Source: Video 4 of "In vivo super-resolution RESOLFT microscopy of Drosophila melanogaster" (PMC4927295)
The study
The authors made transgenic flies that express alpha-tubulin fused to rsEGFP2, a fluorescent protein that can be switched on and off with light, in all cells under a ubiquitin promoter. They use these flies to test RESOLFT super-resolution microscopy on living larvae and dissected living tissues.

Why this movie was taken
It is the fast, small-field time-lapse, made to look at single microtubules; a companion movie covers a larger field more slowly. The tissue is living body wall muscle dissected from a third-instar larva and kept in culture medium; no drug or other treatment is described. Single panel, one channel: the black-red-yellow colour scale shows rsEGFP2-alpha-tubulin signal (brighter means more photons), marking microtubules. Images are raw data. 40 RESOLFT images were recorded, 9.3 s each, over about 6 min; the printed clock is in seconds. The video file repeats images, so not every video frame is a new recording. Field about 52 µm²; scale bar 1 µm.

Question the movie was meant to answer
What, if anything, do individual microtubules in living muscle tissue do over several minutes?

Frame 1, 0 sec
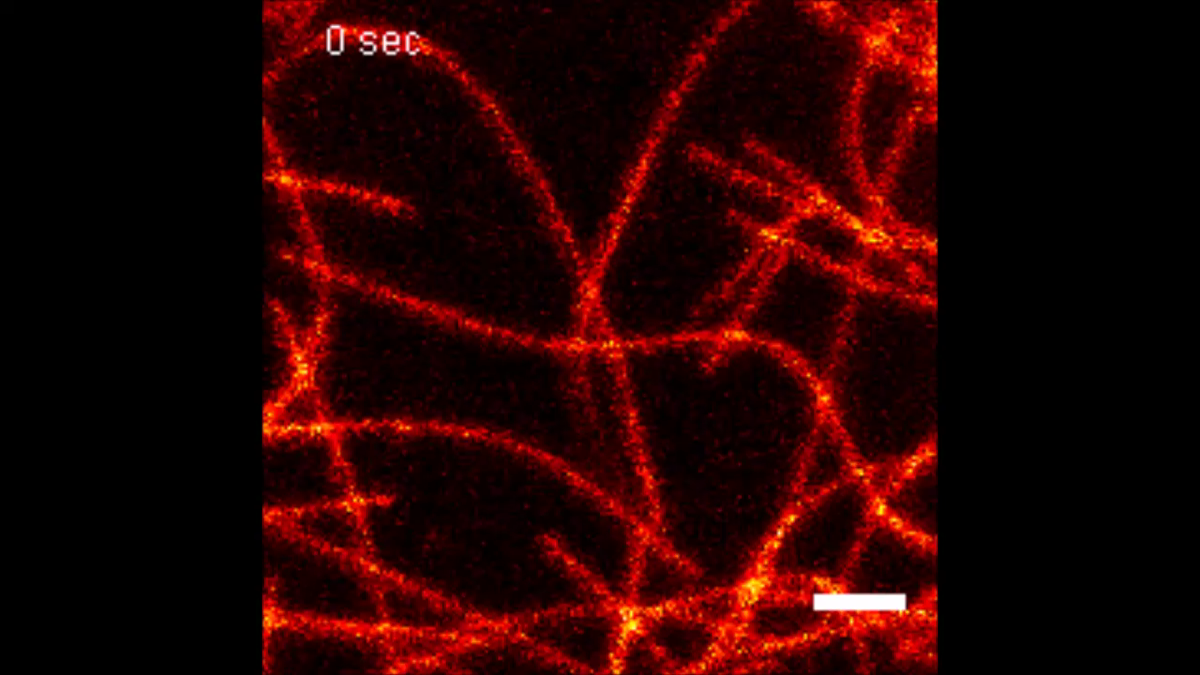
This is part of the microtubule network of a larval body wall muscle, a large multinucleate cell. Each microtubule is a hollow polymer of alpha/beta-tubulin dimers, and here rsEGFP2-tagged alpha-tubulin is built into the lattice alongside the cell's own. In other work on these larval muscles, microtubules form asters anchored at the nuclear envelopes, centrosomes are thought to be disassembled, and the microtubules help to space the nuclei [PMC6013246]. Plus ends elsewhere show dynamic instability: they grow while a GTP-tubulin cap protects them and shrink rapidly when it is lost. The movie asks whether microtubules in differentiated muscle still do this, or are mostly stabilised, and whether they also slide or bend.

At 0 s the network is well polymerised but sparse enough to follow individual filaments. Long microtubules, or perhaps tight bundles, arc for several micrometres and cross in many directions; two of them meet in a V above the central microtubule, the left arm of the V being the upper arc. The crossings are brighter, as expected where tubulin signals overlap. Their smooth bends suggest forces or attachments holding these stiff polymers curved. Several filaments stop in open cytoplasm: one just past a crossing below the lower arc, another pointing into the same gap, and several oblique ones to the right of the V. These are candidate dynamic ends, although a filament leaving the focal plane would look similar. A single frame cannot show growth, shrinkage or polarity.

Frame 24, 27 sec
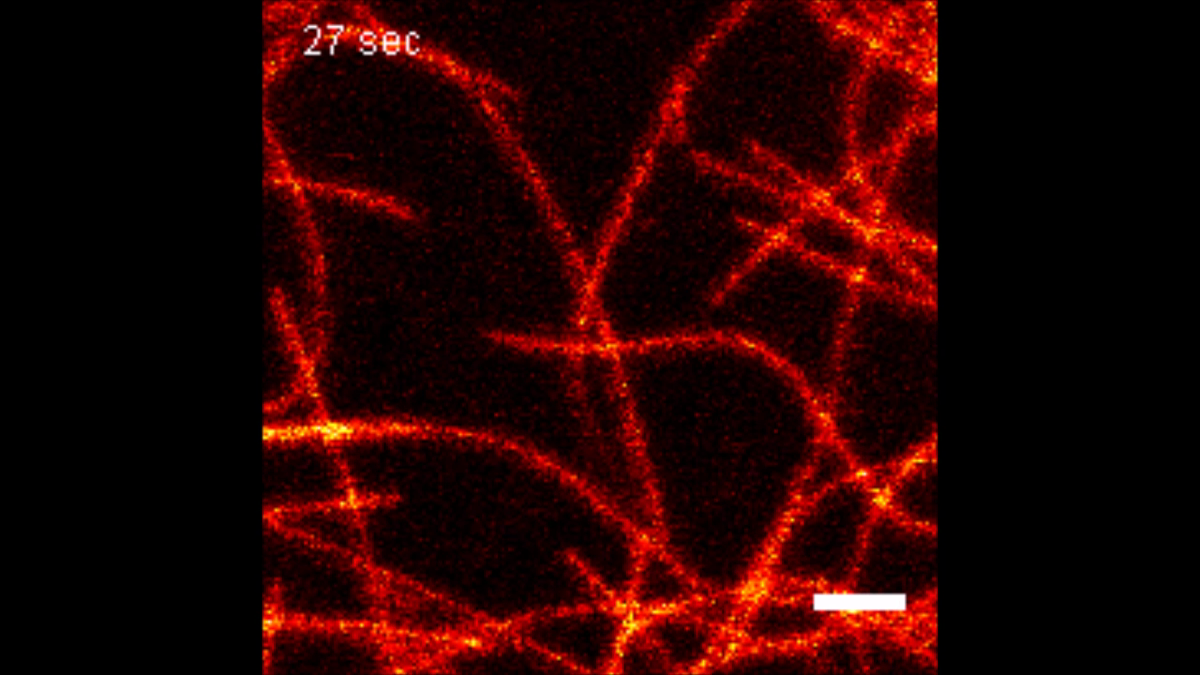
Differentiated muscle microtubules are still undergoing dynamic instability. The long microtubule crossing the middle of the network switches to rapid shortening, a catastrophe. It still reaches the edge of the field at 9 s, has retreated to a crossing by 18 s, then loses nearly 2 µm in the next frame, over 10 µm/min. Its surviving segment stays in place, which favours end depolymerisation over sliding or loss of focus. Probably its GTP-tubulin cap was lost and protofilaments peeled apart, although severing could have exposed the lattice. A second microtubule, poking down from the oblique right-hand filaments beneath the same arc, grows slightly by 9 s, is back at the arc by 18 s and has lost at least another micrometre by 27 s.

Other polymers lengthen. A new tip diverges from the upper arc at 27 s, consistent with growth along an existing microtubule before leaving it. The brighter stretch on the lower arc also lengthens, from about 0.7 to 1.7 µm inside the field, probably as another microtubule grows alongside. Neighbouring microtubules, including the free end below the lower arc, barely move, so switching is individual rather than network-wide.

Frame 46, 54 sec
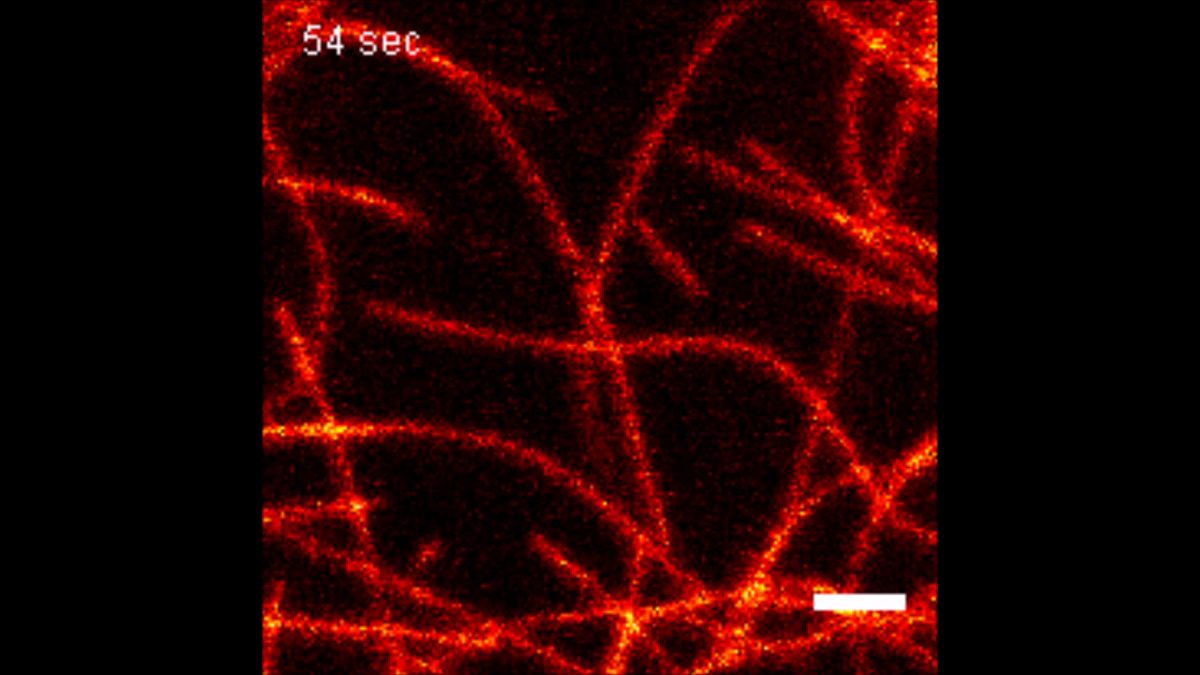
The central microtubule that collapsed has been rescued: it regrows toward the left-hand filaments at nearly 5 µm/min over the first 9 s, then slows to about 2.7 and finally 1.3 µm/min, so by 54 s it has recovered only part of its lost length. A GTP-tubulin cap probably re-formed on its surviving stub, making this end a likely plus end.

A free end among the oblique filaments to the right of the V, stable until 45 s, then undergoes catastrophe. At least 1.5 µm vanishes within 9 s while the filaments it crossed stay sharp, arguing against a focus shift. A microtubule that had grown off the right arm of the V to the field edge by 45 s is likewise gone by 54 s.

Meanwhile, a new microtubule appears beside the V's right arm at 36 s and elongates only at its far end, at about 2 µm/min, to roughly 1 µm. Its fixed near end suggests nucleation or anchoring there, though it could be emerging from another focal plane. The tip leaving the upper arc grew, then nearly paused. Growth is thus slower than collapse, as dynamic instability predicts.

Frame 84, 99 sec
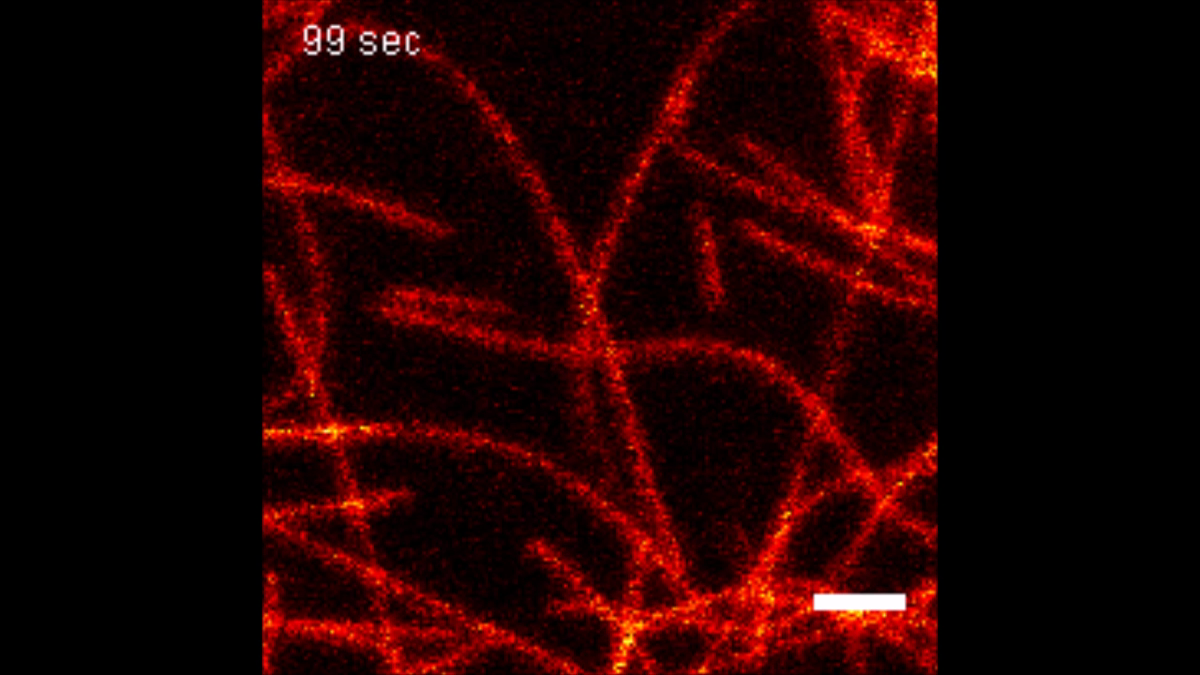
The central microtubule repeats the whole cycle at the same end. By 63 s it has lost about 1.2 µm (roughly 8 µm/min), then is rescued, regrows at about 3 µm/min and nearly stalls by 99 s. Its rescues leave a substantial stub each time, probably because a GTP-tubulin cap re-forms there.

Short microtubules fare differently. The tip on the upper arc and the new filament beside the V are both gone by 63 s, and a side branch on the V's left arm lasts only from 72 to 90 s. Others replace them: one starts beside the central microtubule's tip by 81 s and grows the opposite way at about 2 µm/min, while another appears near the right-hand filaments at 90 s. These could be new nucleations, severed fragments or polymers entering focus.

A right-hand microtubule reaches the V's right arm by 72 s, and that arm then thickens beyond the contact, so it probably turns and grows along it. The long arcs persist, a stable scaffold amid the turnover.

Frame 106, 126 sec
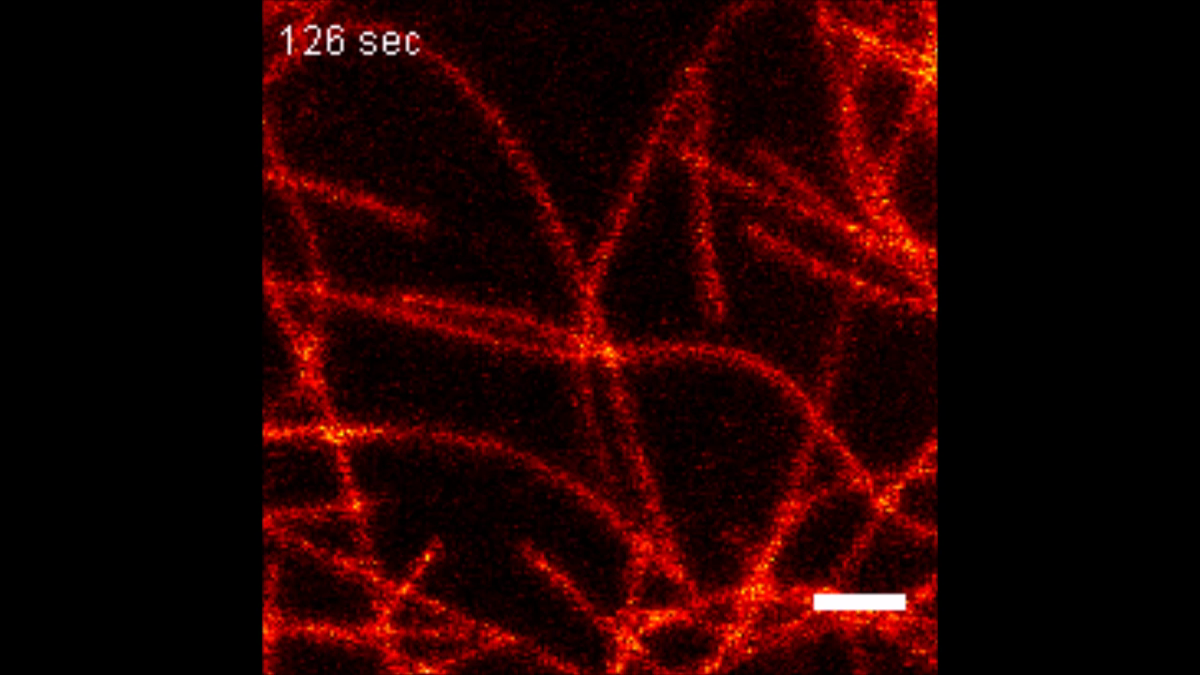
Growth now dominates in the middle of the network. The repeatedly collapsing central microtubule resumes growth, crosses the left-hand filaments by 117 s and reaches the field edge by 126 s, averaging at least 2.5 µm/min, so it has recovered fully from two catastrophes. Its companion grows the opposite way at a similar rate and reaches the V's crossing by 117 s. If both growing tips are plus ends, as is likely, the pair is antiparallel. The companion's rear stays put, favouring polymerisation over motor-driven sliding.

The short right-hand microtubule also elongates from one end, reaching beside the V's right arm, while its other end hardly moves; this makes a drifting fragment less likely. Earlier thickening of that arm has faded, so that added polymer was probably short-lived.

Below the lower arc, the end that protrudes past a crossing loses about 0.5 µm by 117 s, then holds at the crossing, where a contact might stabilise it. Nearby, a new microtubule appears at 108 s and lengthens across an oblique filament from an almost fixed free end.

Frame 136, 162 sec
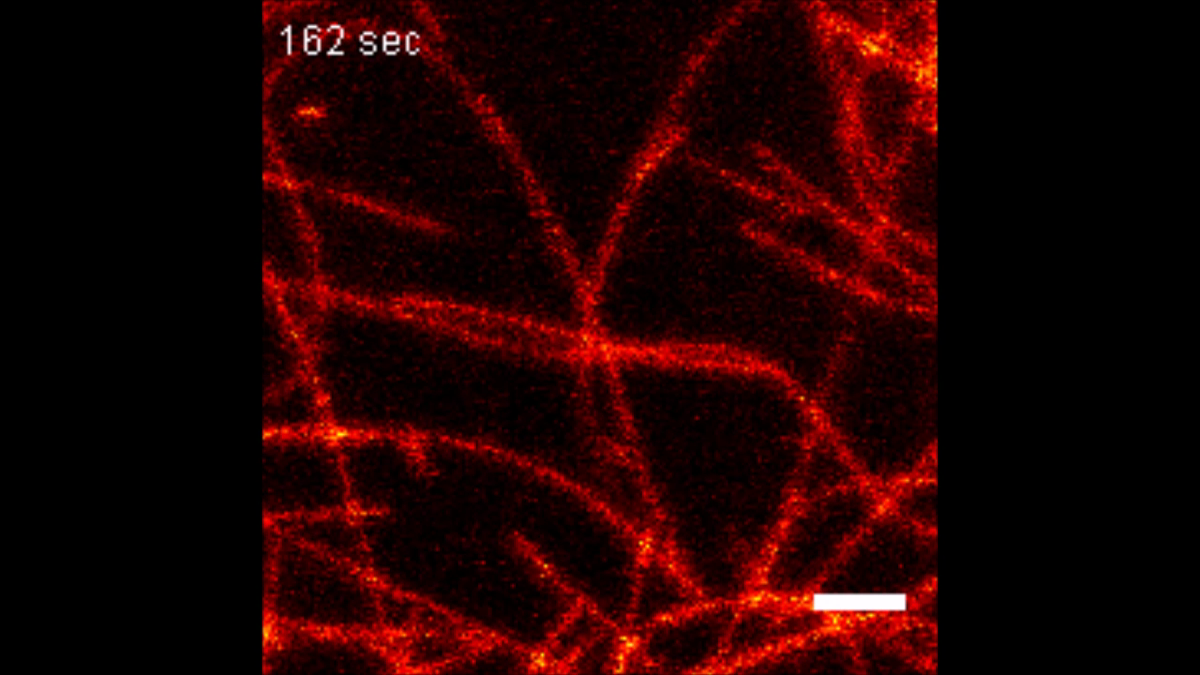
The antiparallel pair in the middle now extends side by side past the V. The companion microtubule passes the V's crossing and keeps polymerising along the underside of the curved filament beyond it: its tip advances from frame to frame at roughly 3 to 4 µm/min, and it reaches the bend by 162 s. It does not copy the curve. From 144 to 162 s two separate lines can be followed, the original arc staying where it was and the companion taking a straighter path about 0.2 µm beneath it until they meet near the bend. The apparent straightening of the arc is thus the second, less curved microtubule. The narrow gap suggests loose guidance or occasional contact; a tight crosslinked bundle is not shown.

Catastrophe continues alongside. The short right-hand microtubule that had been elongating persists through 135 s, then all of its roughly 2.5 µm vanishes by 144 s while its neighbours stay sharp. That favours complete depolymerisation, although its leaving focus is possible. Below the lower arc, the new filament loses its growing part by 135 s and is gone by 144 s, whereas the end that had stopped at the crossing grows back about 0.3 µm past it and survives.

By 162 s the lower part of the V's right arm has thickened again, ending near the right-hand microtubule's contact. Either this microtubule turned along the arm, or another grew up from the crossing.

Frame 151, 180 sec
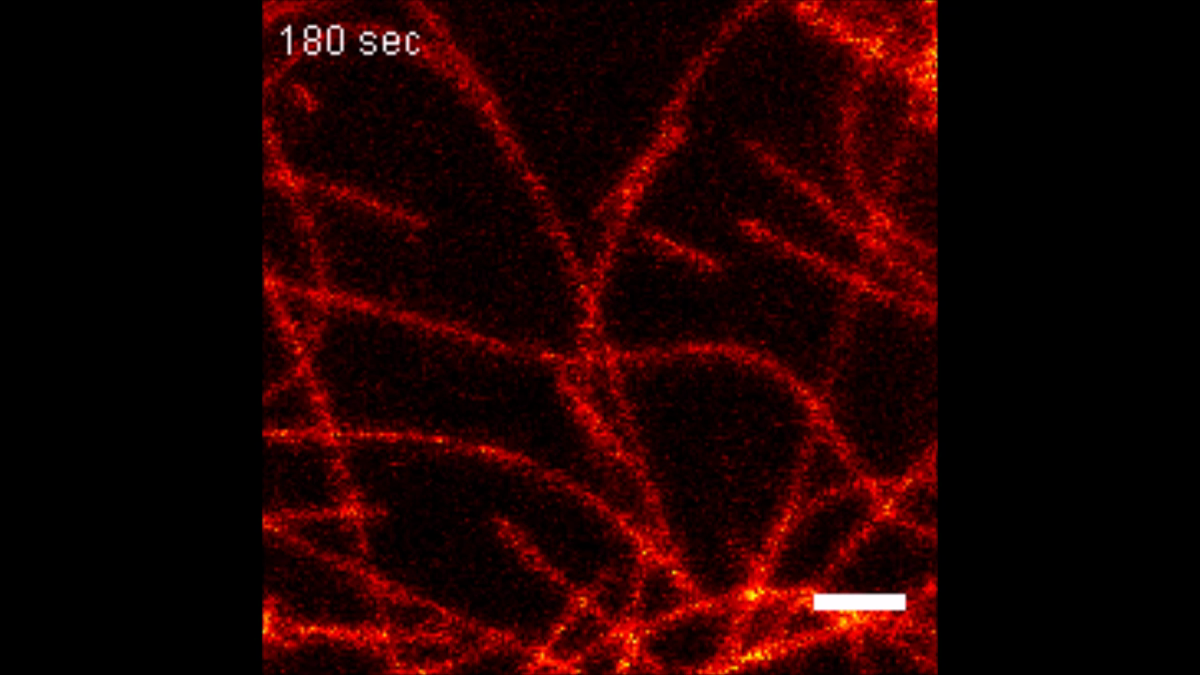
The companion microtubule undergoes catastrophe from the end that had been growing. Its roughly 2 µm beneath the arc is gone by 171 s, about 13 µm/min and several times its growth rate; its older part left of the crossing is still there at 171 s but gone by 180 s, with no rescue. The central microtubule survives, so lying side by side did not protect the partner. The arc left behind keeps almost the line it had while accompanied, its shoulder shifting outward by only about 0.1 µm, so the companion was bearing little visible load.

The right-hand microtubule touching the V's right arm is lost by 171 s, yet the arm's extra polymer remains, with a tip now splaying off it. I had suggested that this microtubule turned along the arm; a separate microtubule or a severed piece now looks likelier.

Other polymers are added. A thick stretch spreads up the V's lower limb and reaches the central microtubule just left of the crossing by 180 s, roughly 4 µm/min, as if a microtubule were growing there. Another runs in from the field edge along the V's left arm, which is visibly broader by 180 s. In the vacated gap, a short microtubule appears and roughly doubles to nearly 1 µm by 180 s, mainly at its right end. It starts beside the V's right arm where the short microtubule of 36 s began, so a persistent seed or anchoring site is possible.

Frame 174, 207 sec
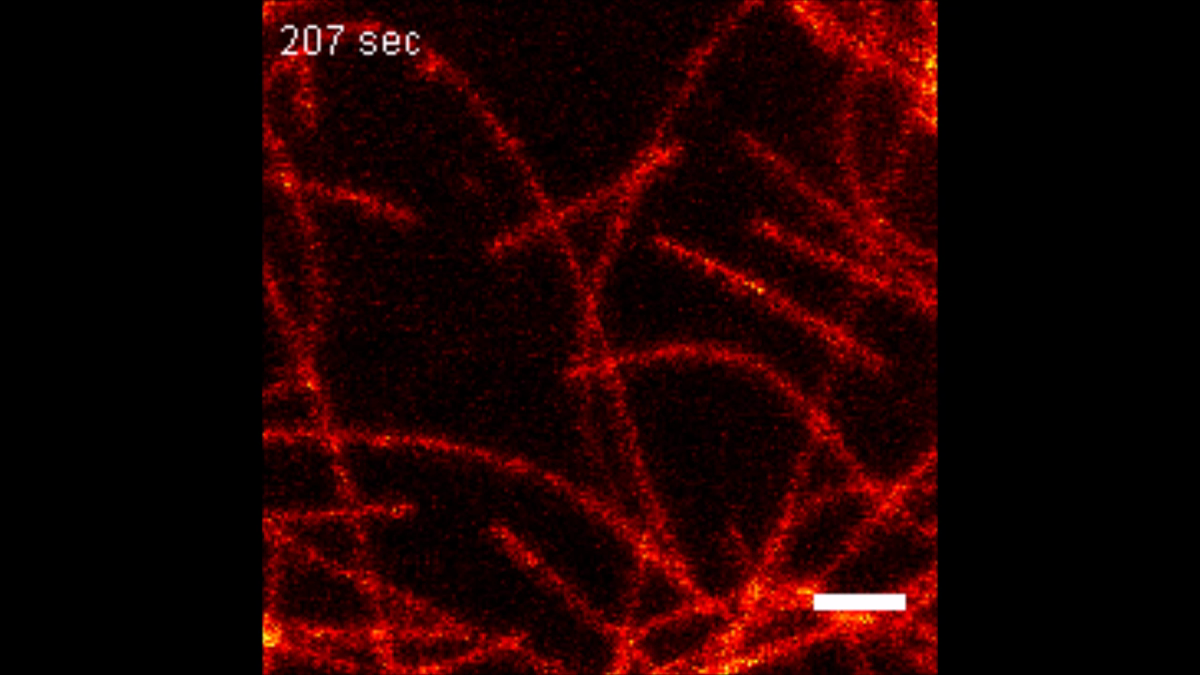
The central microtubule undergoes its third catastrophe, at the end that had twice recovered. It loses at least 2 µm by 189 s (about 13 µm/min), then retreats more slowly, at roughly 6 and then 3 µm/min, toward the V's crossing. Contacts there may slow depolymerisation, or brief regrowth may occur between frames. There is no visible rescue yet. A thick stretch below the crossing also disappears by 189 s.

Meanwhile the short microtubule in the gap grows steadily at about 4 to 5 µm/min, from its right end only, reaching nearly 3 µm. Its left end stays almost fixed, probably capped or anchored, so tubulin addition explains the lengthening better than sliding.

The polymer splaying off the V's right arm elongates across the left arm to over 2 µm, with its upper end nearly still. It also swings outward, so it is a separate microtubule, probably held loosely enough at its contact to pivot. Growth and collapse thus continue side by side.

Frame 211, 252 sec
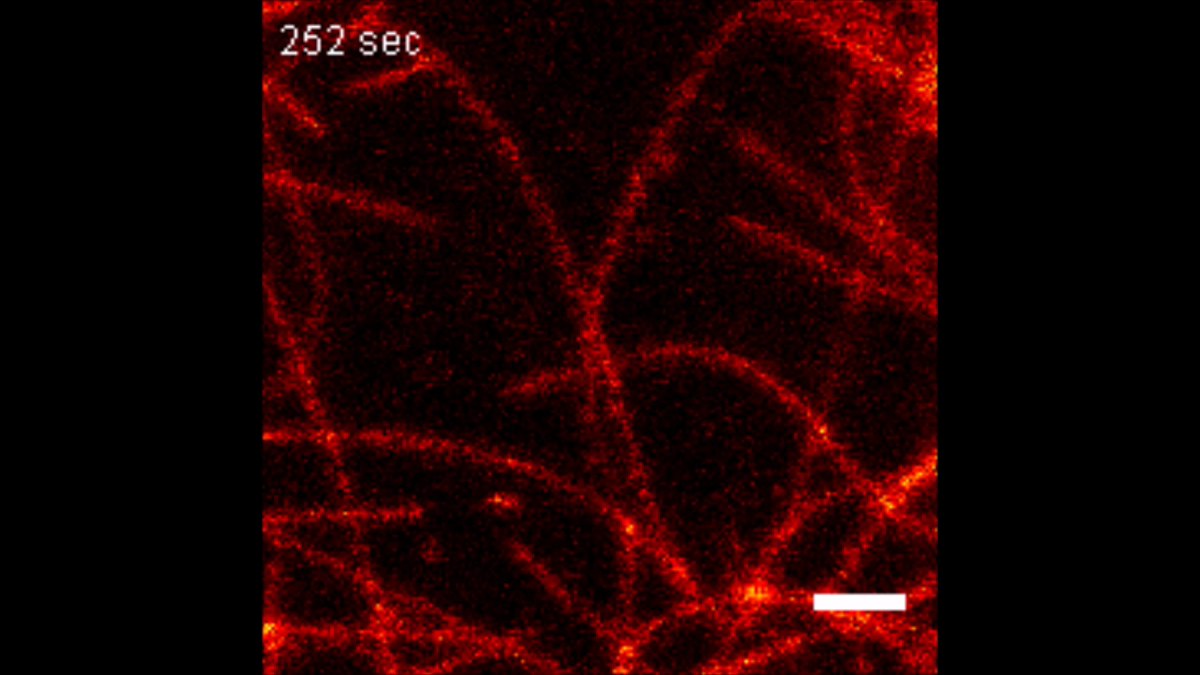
The two microtubules that had been growing steadily now collapse, while the central one is rescued a third time. The microtubule in the gap grows to the field edge by 225 s, where its end curves down toward the bright bundle, probably deflected by it. It straightens by 243 s, as if that contact was released, and all of its nearly 4 µm is gone by 252 s. That is about 25 µm/min, twice the earlier collapses, so shrinkage from both ends, severing or leaving focus must be considered alongside a single catastrophe.

The polymer across the V shows depolymerisation more clearly. Its growing lower end stalls by 225 s, while its other end, nearly still until then, creeps out by about 0.4 µm up to 234 s, perhaps slower minus-end growth or a small slide. The lower end then loses over 1 µm by 243 s while the other hardly moves, and almost all the rest follows by 252 s.

The central microtubule barely advances at the V's crossing until 234 s, then regrows, reaching about 2 µm/min. Contact at the crossing might protect its lattice, but its first two collapses had ended over 1 µm short of this crossing, in open cytoplasm, so a crossing is not needed for rescue. Another microtubule begins to branch from the upper arc at 243 s and lengthens, so turnover continues.

